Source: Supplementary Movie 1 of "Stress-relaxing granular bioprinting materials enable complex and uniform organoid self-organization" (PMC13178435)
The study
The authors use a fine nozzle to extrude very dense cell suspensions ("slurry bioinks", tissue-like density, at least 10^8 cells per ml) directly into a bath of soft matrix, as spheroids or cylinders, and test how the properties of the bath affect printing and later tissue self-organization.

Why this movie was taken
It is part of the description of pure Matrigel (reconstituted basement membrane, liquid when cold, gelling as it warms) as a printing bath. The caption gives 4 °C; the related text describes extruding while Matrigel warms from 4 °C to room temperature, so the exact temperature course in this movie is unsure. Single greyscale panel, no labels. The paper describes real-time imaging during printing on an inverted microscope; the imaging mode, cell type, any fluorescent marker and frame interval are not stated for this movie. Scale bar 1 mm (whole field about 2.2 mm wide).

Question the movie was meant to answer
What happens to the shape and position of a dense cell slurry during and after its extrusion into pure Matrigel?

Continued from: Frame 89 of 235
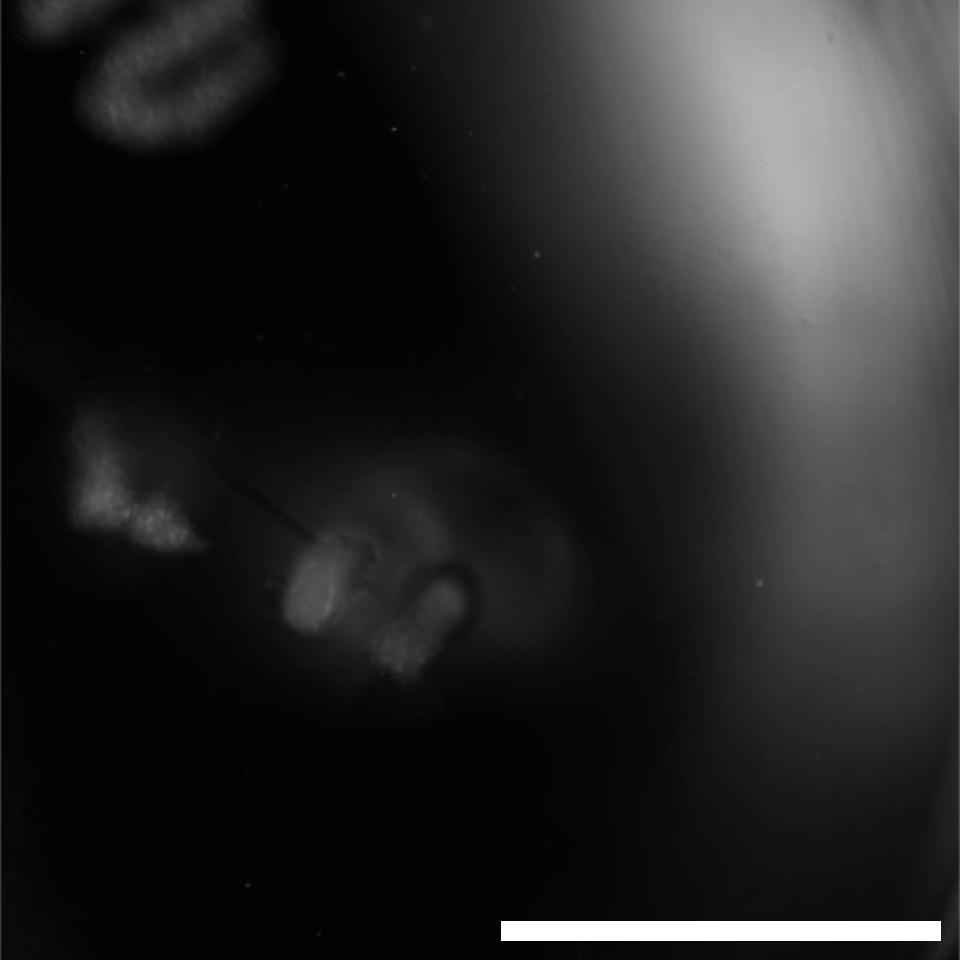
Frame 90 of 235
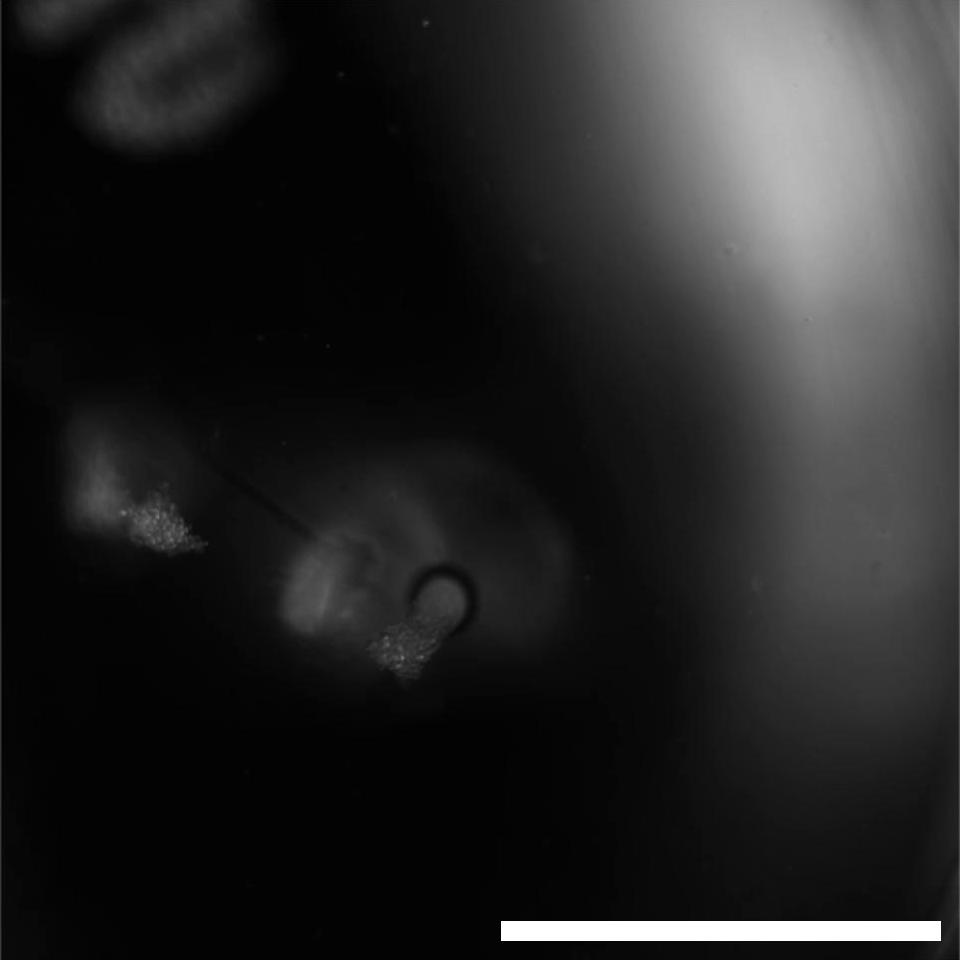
The slurry does not visibly advance over this single frame: the freshly extruded cells keep the same outline and reach. The focal plane jumps to the nozzle mouth. The nozzle rim, the new cell mass and one arm of the bent strip sharpen together, while the oval body, the strip's other arm and the loop blur, and one set of specks in the bath replaces another. So many opposite changes in place rule out sinking as their main cause.

The refocus shows that the fresh cells lie close to the depth of the opening, so they have not yet dropped far below it. The mass now resolves into grains about 10 µm across, consistent with single cells, with a ragged edge. Cells this newly extruded probably adhere weakly and have not rounded up as a cohesive tissue would. They interrupt the rim on one side, so they probably spill out beneath it. The strip's arms occupy different depths, which supports a folded or slanted deposit.

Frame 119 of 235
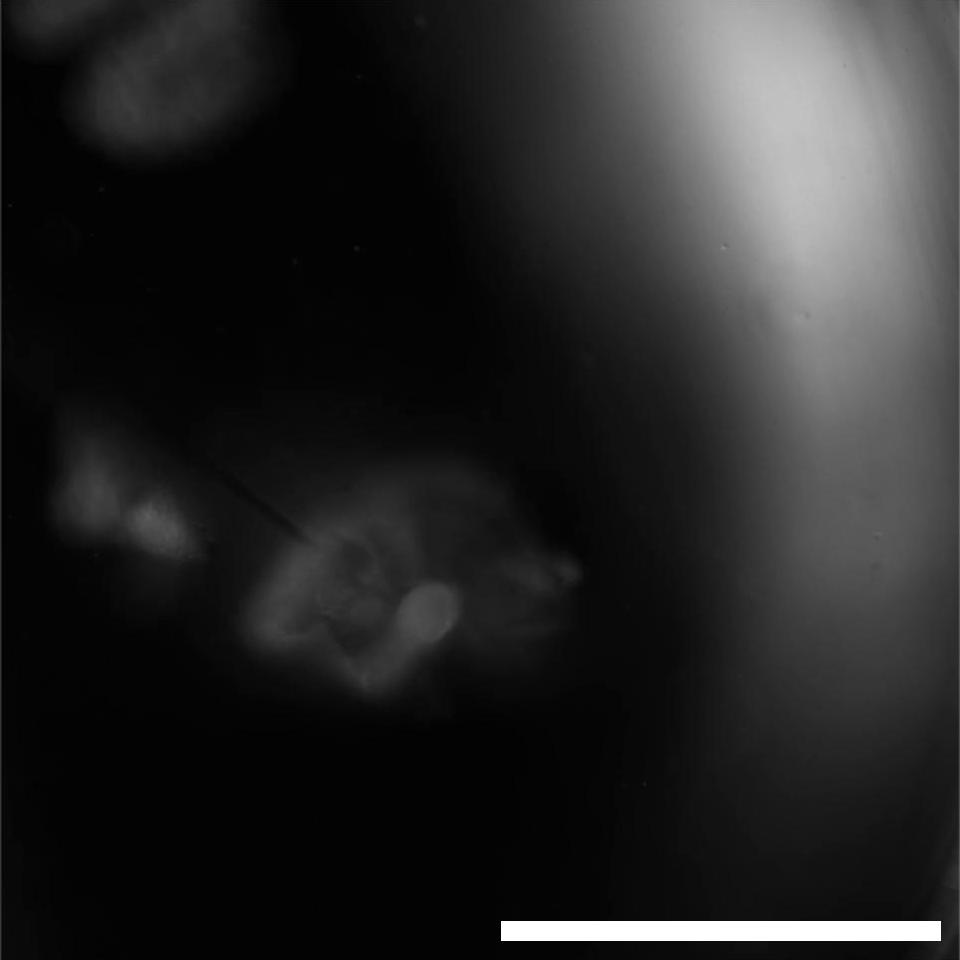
The nozzle pushes out a second burst of slurry, and the short stub grows within about eight frames into a smooth strand reaching about 0.35 mm from the opening. Its cells blur while the nozzle rim and strip arm stay sharp, then resolve after a refocus that also sharpens the loop. The strand has therefore really left the nozzle's depth, probably by sinking or being pushed obliquely downward.

The older oval body extends the same way during the same burst: its far end advances about 40 µm while the focus is steady, and it now appears as a parallel rod. Matrix displaced by the new cells probably drags or pushes it, which suggests a soft, yielding bath, though it may also be tipping. The parallel strands point to a shared bias, such as nozzle tilt or bath flow, and make a random tear less likely.

The dark rim then fades and does not return when the focus climbs back through the depth where the strip arm is sharp, so the nozzle has lifted off. The halo around it persists, so it is probably still above the strand in the bath. During this lift the strand's far end draws back about 0.1 mm toward the nozzle's position, and the older rod retreats slightly too. Suction, or a pull toward the upright by the rising nozzle, could do this. The strand remains attached to a rounded head, while folds and a small bright lump appear nearby, probably disturbed Matrigel and trailing cells.

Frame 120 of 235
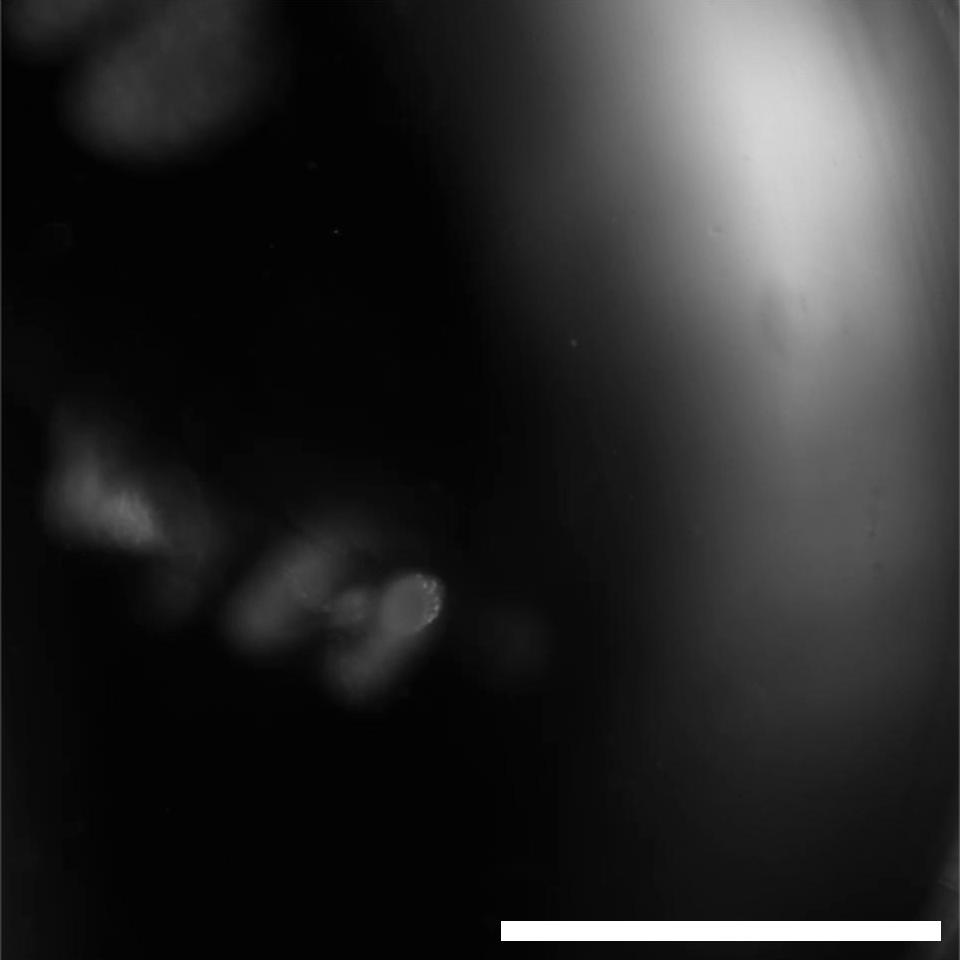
The nozzle leaves the bath, and the fresh slurry strand stays in one piece as the Matrigel shifts around it. The halo and altered light that have accompanied the nozzle disappear in this single step. The strand's rounded head moves about 45 µm toward the older deposits, and several specks in the Matrigel move about 50–60 µm roughly the same way, although a refocus makes some hard to match. This is largely opposite to the jump the specks made when the nozzle arrived, so the matrix is probably flowing or recoiling into the space the nozzle vacates. The distant loop barely moves, which again means shear rather than dish movement, with the loop in a slower layer. A liquid or weak, partly gelled bath would both allow this.

The focal plane has also jumped, so the loss of the folds and dark line does not show that the matrix has healed. The small bright lump vanishes too, leaving its identity as trailing cells unconfirmed.

The head now shows cell-sized bright grains along one edge and is about 0.13–0.14 mm wide, much like the original disc. That disc was therefore probably the upper end of an earlier strand. A small body between the two strands also comes closer to focus, where the blurred lump beside the disc used to be, so it probably lies high in the bath.

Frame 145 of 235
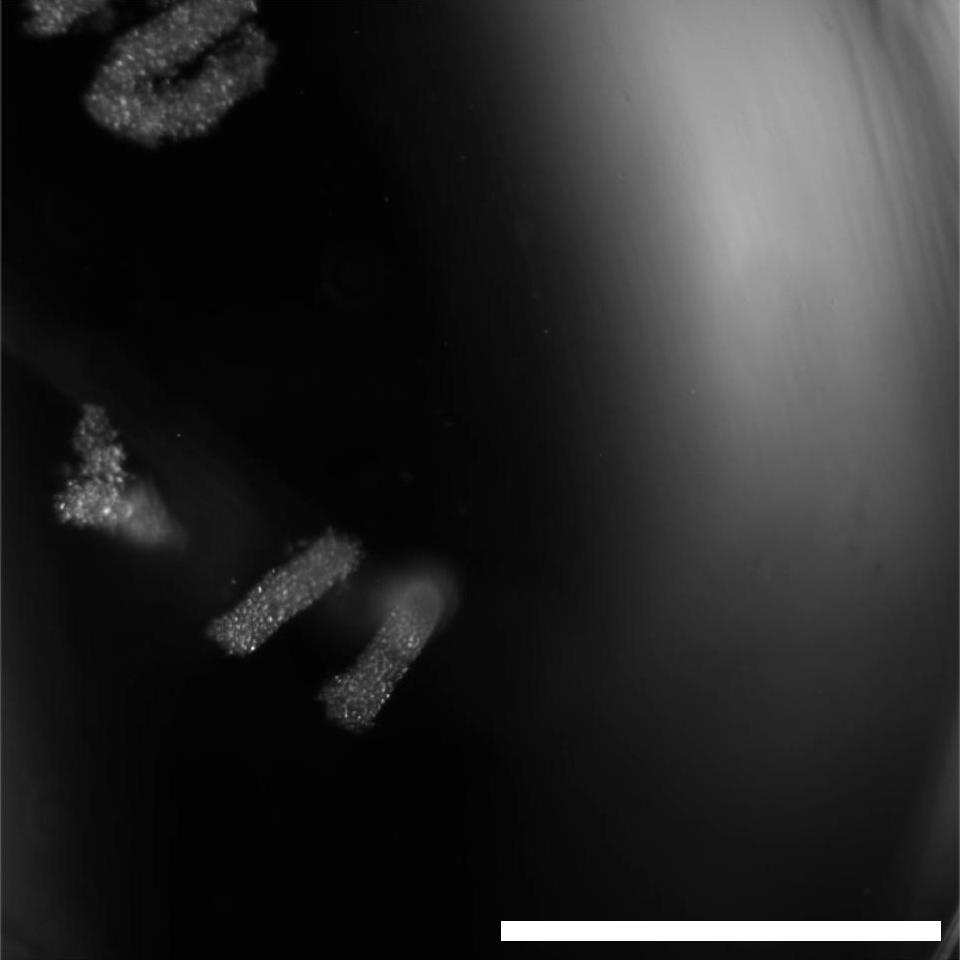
The slurry strands are tipping toward a common depth, probably the layer where dense cells come to rest in weak or ungelled Matrigel. The focus first climbs, and a ragged granular cluster about 0.1 mm across becomes sharp between the two strands while everything else blurs, so some cells are still suspended well above the rest. The focus then drops, and the loop, the older rod and the far end of the fresh strand sharpen together. The older rod is sharp along its whole length of about 0.4 mm, so it lies nearly flat, while the fresh strand's head stays blurred, so it still slants.

With the loop almost still, the fresh strand's far end then advances steadily by about 45 µm, near 3 µm per frame. The older rod's far end slides about 30 µm while its other end moves only about 5 µm, so its projected length is still growing. Both fit slanted cylinders rotating toward horizontal. The original disc was probably an upright strand seen end-on that has toppled into this rod; matrix displaced by the second burst probably helped, since the rod lengthened most during it. The resting layer could be the dish floor.

The loop is a strand folded into a hairpin around a gap, rather than a body with a cell-poor core. Grains are distinct and edges ragged, but few cells appear detached: the dense slurry keeps its cylindrical form while the bath fails to hold its orientation.

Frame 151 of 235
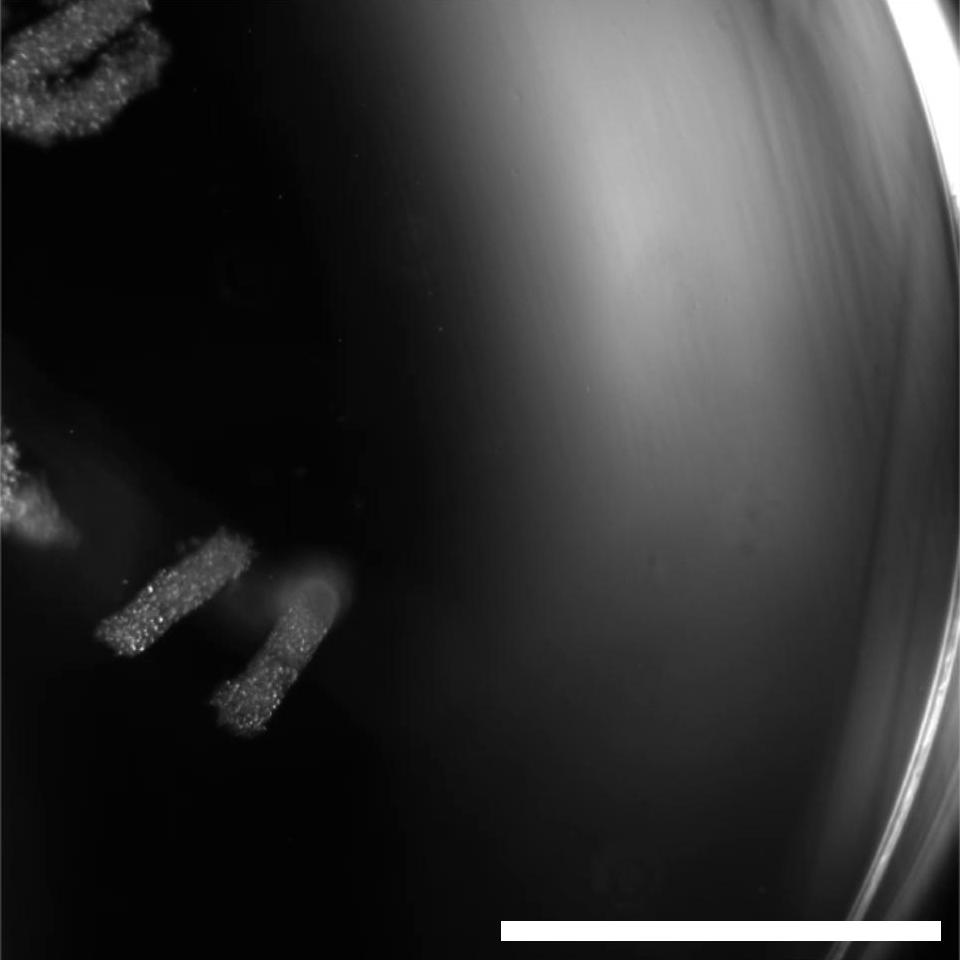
The cell strands and the surrounding bath move together again, so most of the motion here is not slurry drifting through the Matrigel. The loop, both rods, the bath specks and the streaked margin first shift about 45 µm one way. They then reverse, travelling nearly 0.3 mm back before slowing, for a net shift of about 0.24 mm. This shared reversal points to repositioning of the dish. A bright curved edge enters with them, probably the well wall or the Matrigel margin.

Beneath that shared motion, the fresh strand keeps tipping: measured against the loop, its far end advances about 15 µm, the same pace per frame as before, while its blurred head stays close to its place. The older rod's far end may slide several micrometres as well. A steady pace through the dish movement fits cells sinking slowly in a viscous bath and gives no sign that the matrix is arresting them.

The ragged edges and packing survive the start, stop and reversal without visible cell shedding, but moving everything together puts little stress on the slurry.

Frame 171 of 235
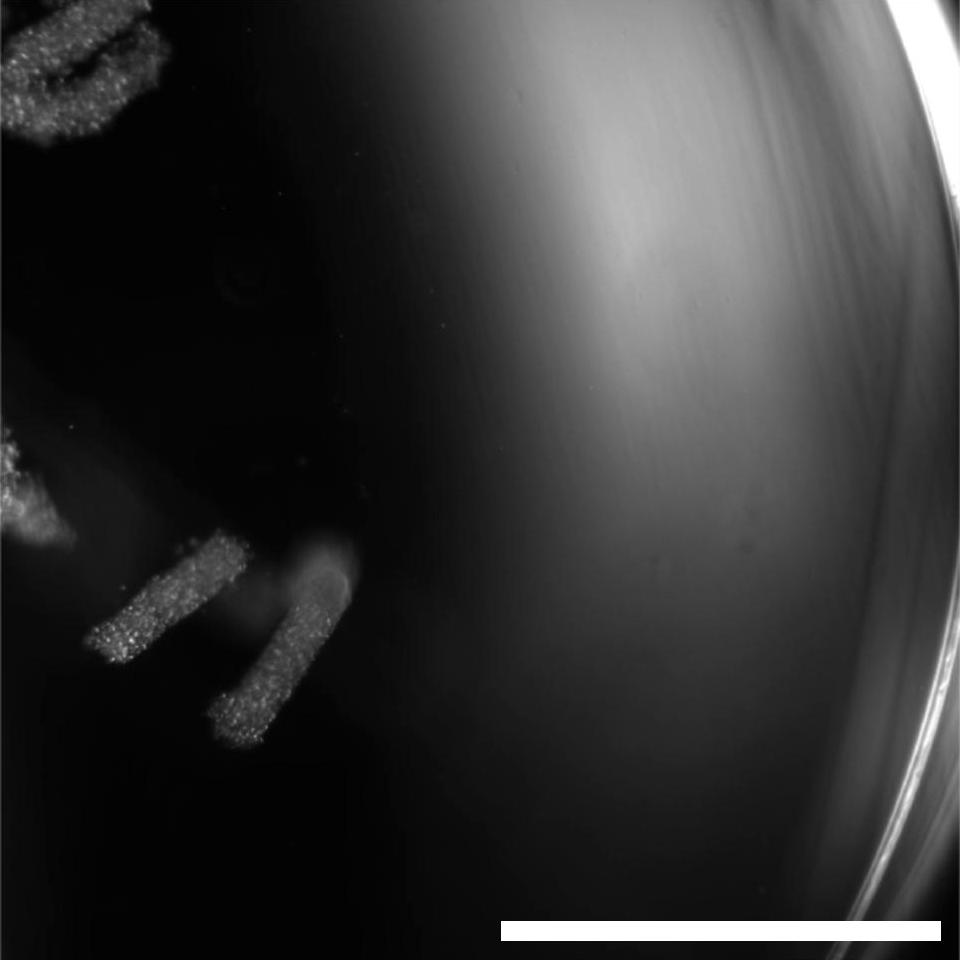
The fresh slurry strand is still tipping over. With the dish margin and loop stationary, the strand's far end slides about 30 µm one way, slowing almost to a stop by the end, while its blurred head moves about 45 µm the other way. Its projected length grows by about 70 µm, the head's rim becomes clearer, and its width barely changes. A slanted cylinder rotating toward horizontal explains this better than stretching of the slurry.

Specks in the Matrigel beyond the head shift about 15–25 µm the same way as the head, with smaller shifts farther off, while a speck by the older rod follows that rod the opposite way. The falling strand is probably stirring a slow local flow, which supports a viscous, ungelled bath, although a very weak gel could also creep. The older rod slides 15–25 µm lengthwise and its bright grains fade or change place, so it too may still be settling or rolling. The loop's stillness fits resting on the floor. The cells stay packed: the cylinder loses its orientation, but not its form.

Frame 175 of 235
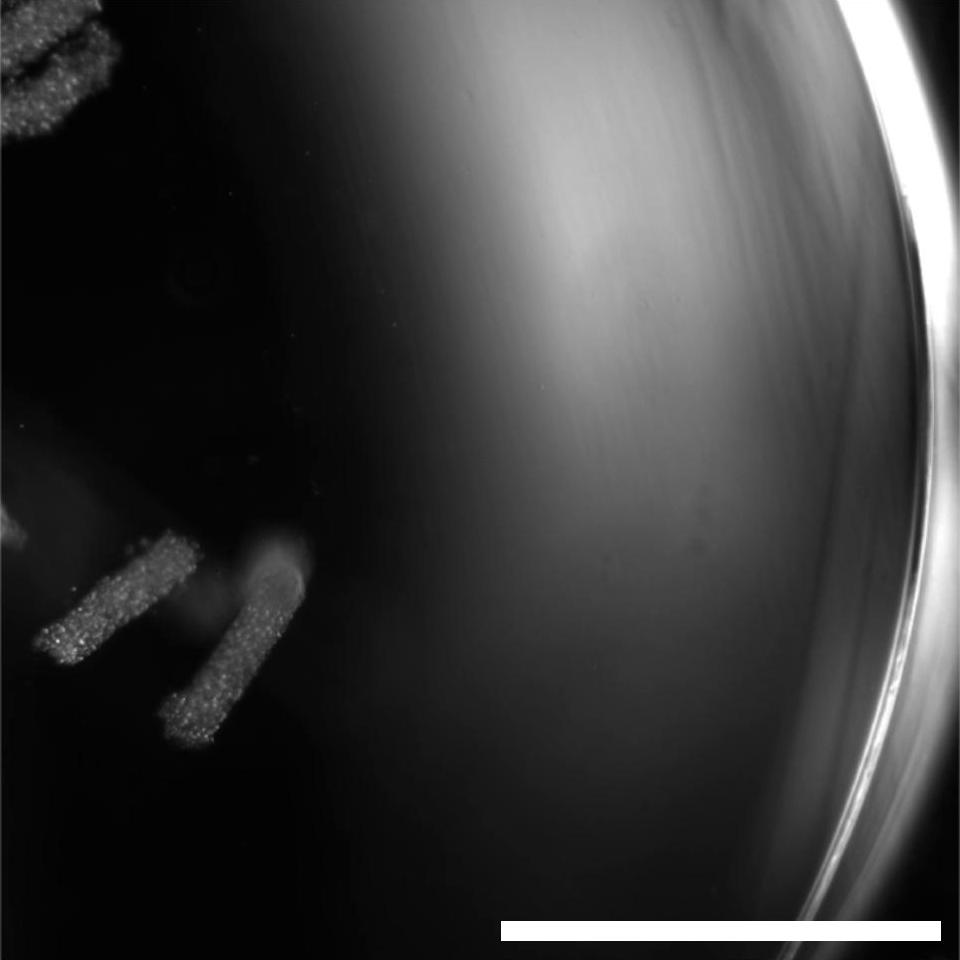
The cell strands, the Matrigel and the curved margin travel together, so this is another repositioning of the dish and not flow of slurry through the bath. All first shift about 25 µm one way, then reverse and move back, ending about 110 µm from where they started. The loop, both rods, the bath specks and the margin all share this displacement to within about 10 µm, and the bent strip is carried almost out of view.

Against the nearby specks, the strands show no clear further tipping, stretching or cell loss. The fresh strand's head rim may have crept about 10 µm outward while its far end stayed put, which would fit continued slow settling but is near the limit of measurement. Four frames are too few to say that settling has stopped or that the matrix has gelled. The packed cells keep their ragged cylinders through the reversal, but moving the whole dish puts little stress on them.

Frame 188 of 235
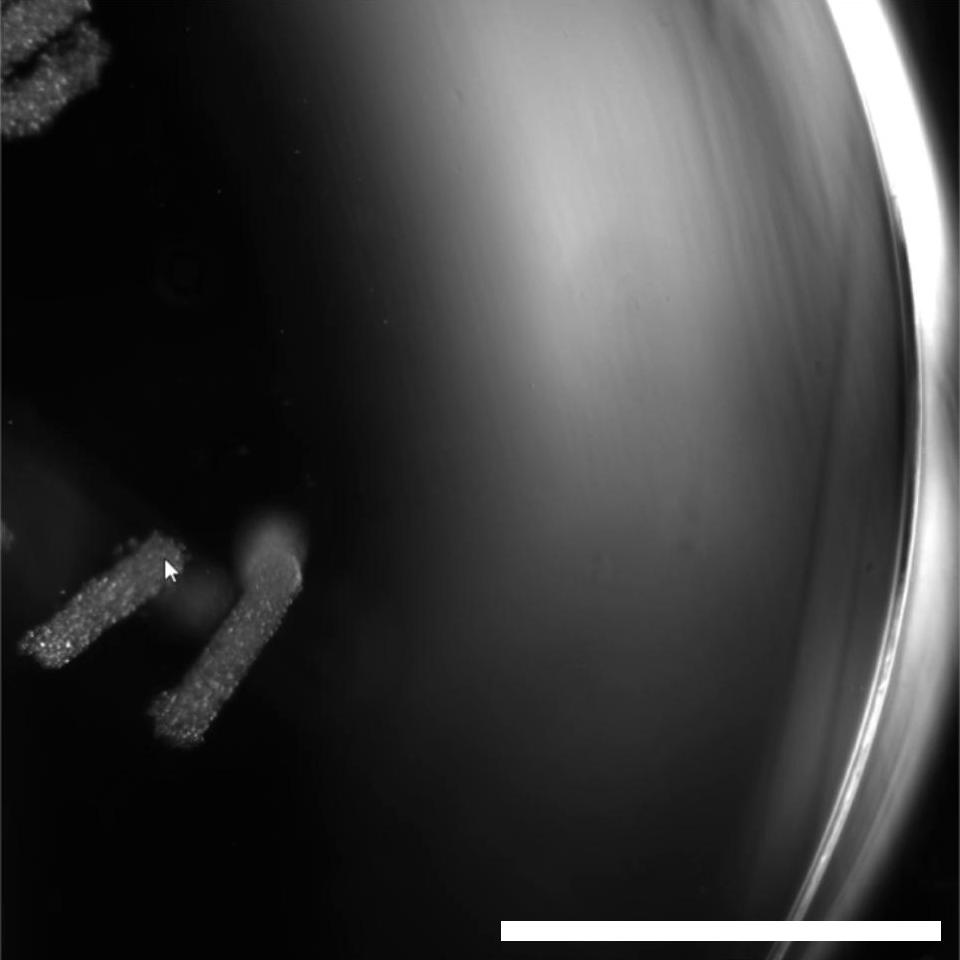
The fresh cell strand is still toppling. After an early dish shift of about 30 µm, the loop and margin stay still. Measured against the margin, the strand's blurred head creeps about 40 µm outward, its bright-edged rim about half as far, and its far end does not measurably move. The projected cylinder lengthens accordingly. Previously both ends slid apart; now the strand seems to pivot about its far end, which has probably come to rest on the floor or a firmer layer.

Specks just beyond the head drift about 15–20 µm broadly the same way, and distant ones much less. The matrix is therefore still yielding around the falling cells, as viscous or very weakly gelled Matrigel would, and refocusing alone would not explain this pattern. The older rod no longer slides measurably against the margin, so it has probably settled. A blurred round body between the two strands becomes a little more distinct, where the granular cluster was seen higher in the bath, so that cluster may be sinking. The strands shed no obvious cells: the dense packing outlasts the loss of orientation.

